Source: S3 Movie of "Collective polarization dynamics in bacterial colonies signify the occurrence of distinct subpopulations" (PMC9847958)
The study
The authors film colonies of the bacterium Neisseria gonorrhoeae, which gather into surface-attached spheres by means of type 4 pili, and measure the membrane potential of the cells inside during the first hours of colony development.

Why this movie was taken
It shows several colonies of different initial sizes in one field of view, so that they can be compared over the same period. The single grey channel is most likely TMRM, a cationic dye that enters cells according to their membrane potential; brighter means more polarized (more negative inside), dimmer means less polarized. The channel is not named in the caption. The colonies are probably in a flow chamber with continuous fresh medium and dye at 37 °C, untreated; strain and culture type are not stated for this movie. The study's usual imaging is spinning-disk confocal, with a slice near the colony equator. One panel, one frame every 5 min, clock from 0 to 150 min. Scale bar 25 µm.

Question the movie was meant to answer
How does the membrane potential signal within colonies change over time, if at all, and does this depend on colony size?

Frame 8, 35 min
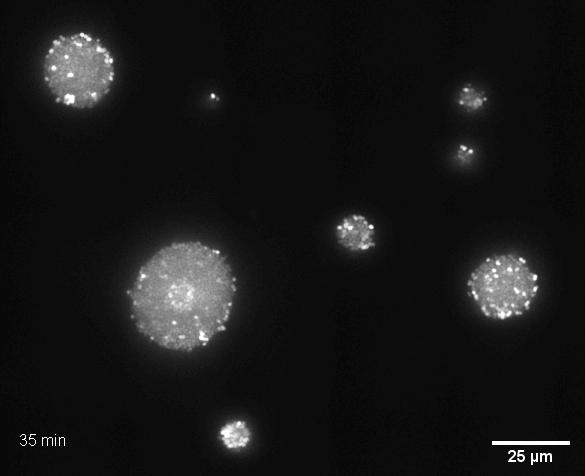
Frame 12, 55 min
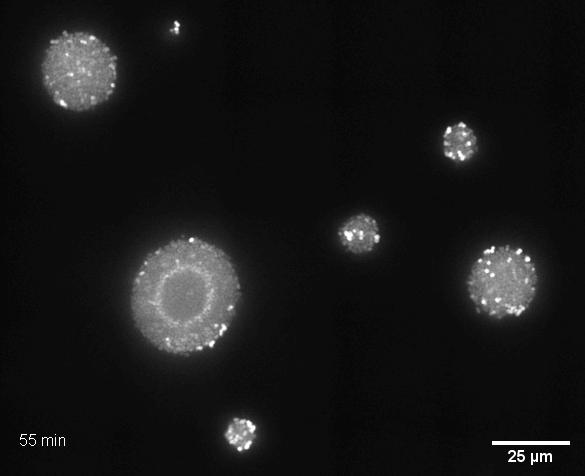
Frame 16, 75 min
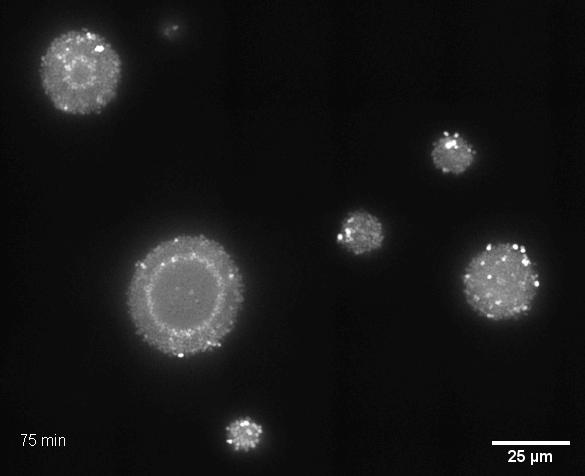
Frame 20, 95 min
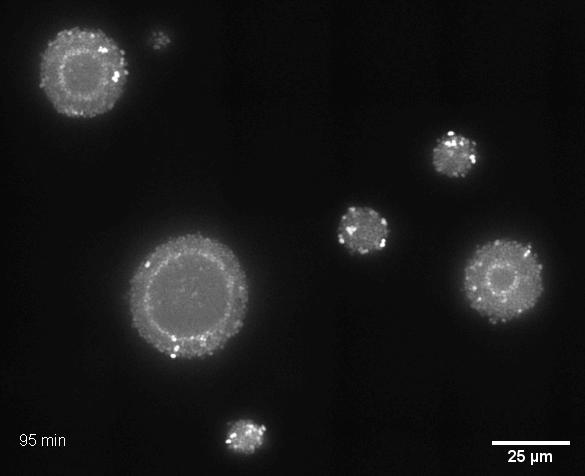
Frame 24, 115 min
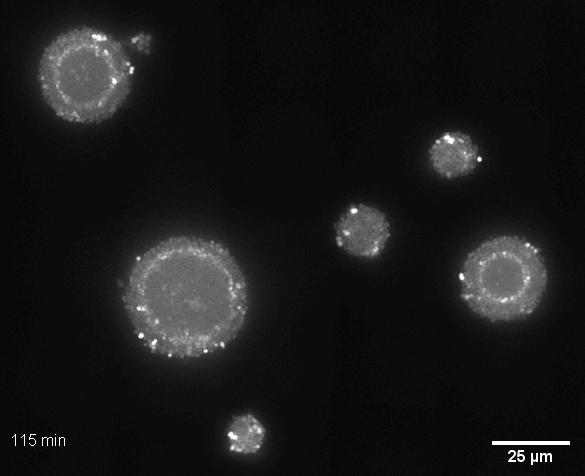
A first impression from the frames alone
The shell does not thin as it slows, so the hyperpolarized state probably has no fixed duration. Notes and frames: the front slows from nearly 0.4 to about 0.04 µm per minute by 115 min, yet the bright band stays a few cells wide and even broadens. If each cell fired a pulse of fixed length, the band should narrow roughly in proportion to front speed. Inference: cells early in the movie are hyperpolarized for minutes, while late ones may stay so for tens of minutes, as if potential reads local conditions within a narrow window. The shell may then be a standing zone rather than a propagating pulse.

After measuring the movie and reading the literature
Bright shell keeps its width as it slows
In two of three large bacterial colonies in one film, the shell of more strongly charged cells stayed about two micrometres thick while its outward speed fell at least fivefold, which a single charge pulse of fixed length would not give; the third colony could not decide.

No single cell was followed through the shell, and neither cell flow nor oxygen was measured. What follows concerns the shell as a whole, in three colonies of one field.

Colonies of gonococci develop a bright, hyperpolarized shell that starts at the centre and moves outward. The first reader noticed that it does not thin as it slows, and argued that hyperpolarization has no fixed duration.

In the largest colony the front slows from about 0.3 µm/min to 0.05 by 110 min, then holds 6.4-7.0 µm below the edge. Its width is 2.1 µm at 45 min and 1.9 at 100 and 150. Width and normalized area do not follow speed there or in the upper-left colony; in the right colony speed changes only 1.8-fold, width rises somewhat with speed, and a fixed pulse cannot be excluded. The test therefore succeeds in 2 of 3 colonies. The claimed broadening is confined to the bottom quadrant in the last frames.

Area is the stronger test. If every cell fires once for a fixed time, area must fall with speed, however blurred or unsynchronized the cells are. Simulated pulses of 8 min nearly vanish late; pulses of 30 min give no early hollow core; a zone of constant width fits. Culture age alone is unlikely: at 110 min the largest colony's front is less than half as fast as the other two, with similar widths.

Mean dwell should therefore lengthen from about 9 min to 30 min or more. This is inferred. Cells could blink repeatedly inside a standing zone; pattern persistence did not settle it and is lost late.

The source paper already says that the shell mostly becomes stationary, gives a thickness of 3-4 µm and proposes an oxygen threshold. Its figures show the shell lasting hours and moving back inward after azithromycin. I found no width or dwell plotted against speed there or in the related papers searched. Its correlation maps, especially for the pilT-WB2 strain, show a band that looks narrower late; this is a different quantity, but it speaks against generalizing. What is new is a modest quantitative test supporting the authors' local-threshold picture over a fixed pulse.

A simple concentration window on the paper's quadratic profile would thin as 1/r; constant width fits better in 2 of 3 colonies. The cause is untested. One-minute single-cell TMRM tracking through a fast early and a slow late shell would decide.

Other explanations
1. Constant-duration pulse with blur hiding the narrowing. For: R colony undecided; simulated floor of inner half-width about 0.6 µm. Against: observed 0.9-1.1 in L, and blur cannot restore area. 7%.
2. Asynchronous single brief pulses. Against: area argument and simulation in L. 3%.
3. Repeated brief blinking inside a standing zone. For: rising patchiness and loss of pattern persistence late. Not excluded; compatible with a standing zone but not with continuously bright cells. 35% as a contributor.
4. Pulse length grows with age of the culture. Against: equal widths at the same clock time despite 2.3-2.6-fold different speeds (three colonies, one field). A clock private to each colony remains possible. 10%.
5. Permanently bright cells carried outward. Against early: authors put growth flow 4- to 5-fold below shell speed. Late, cells carried by expansion could contribute. 25% late.
6. Display, focus or deformation artefact. Dimming and late deformation are real, but width is insensitive to linear brightness scaling. 4%.

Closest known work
Nearest: PMC9847958 (opened; source): same shell, stopping, oxygen threshold, one thickness. Left as new: width and area measured against speed within colonies, and rejection of a fixed pulse in 2 of 3.
PMC13692229 (passages opened; preprint): several bacteria hyperpolarize on oxygen drops, scaling with deprivation; same idea that potential reads local oxygen, but imposed shifts and no travelling shell width.
PMC11928028 (passages opened): light-triggered E. coli biofilm wavefronts with slowing speed; excitable model, no width-speed test in the passages read.
PMC12694845 (abstract only): B. subtilis electrochemical signalling model; different mechanism.

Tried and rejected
First simulation: random cell placement, swamped by density noise, could not separate models; replaced by a density-normalized one with a shell-free null. 
Pooled intervals treating frames as independent: too narrow, and they hid that R is undecided; replaced by per-colony block bootstrap. 
Azimuthal persistence as a dwell proxy: inconclusive. 
S2 width: not usable. 
Whole-ring broadening: rejected. 
Single-cell tracking: not attempted; 5 min sampling in packed, moving cells.

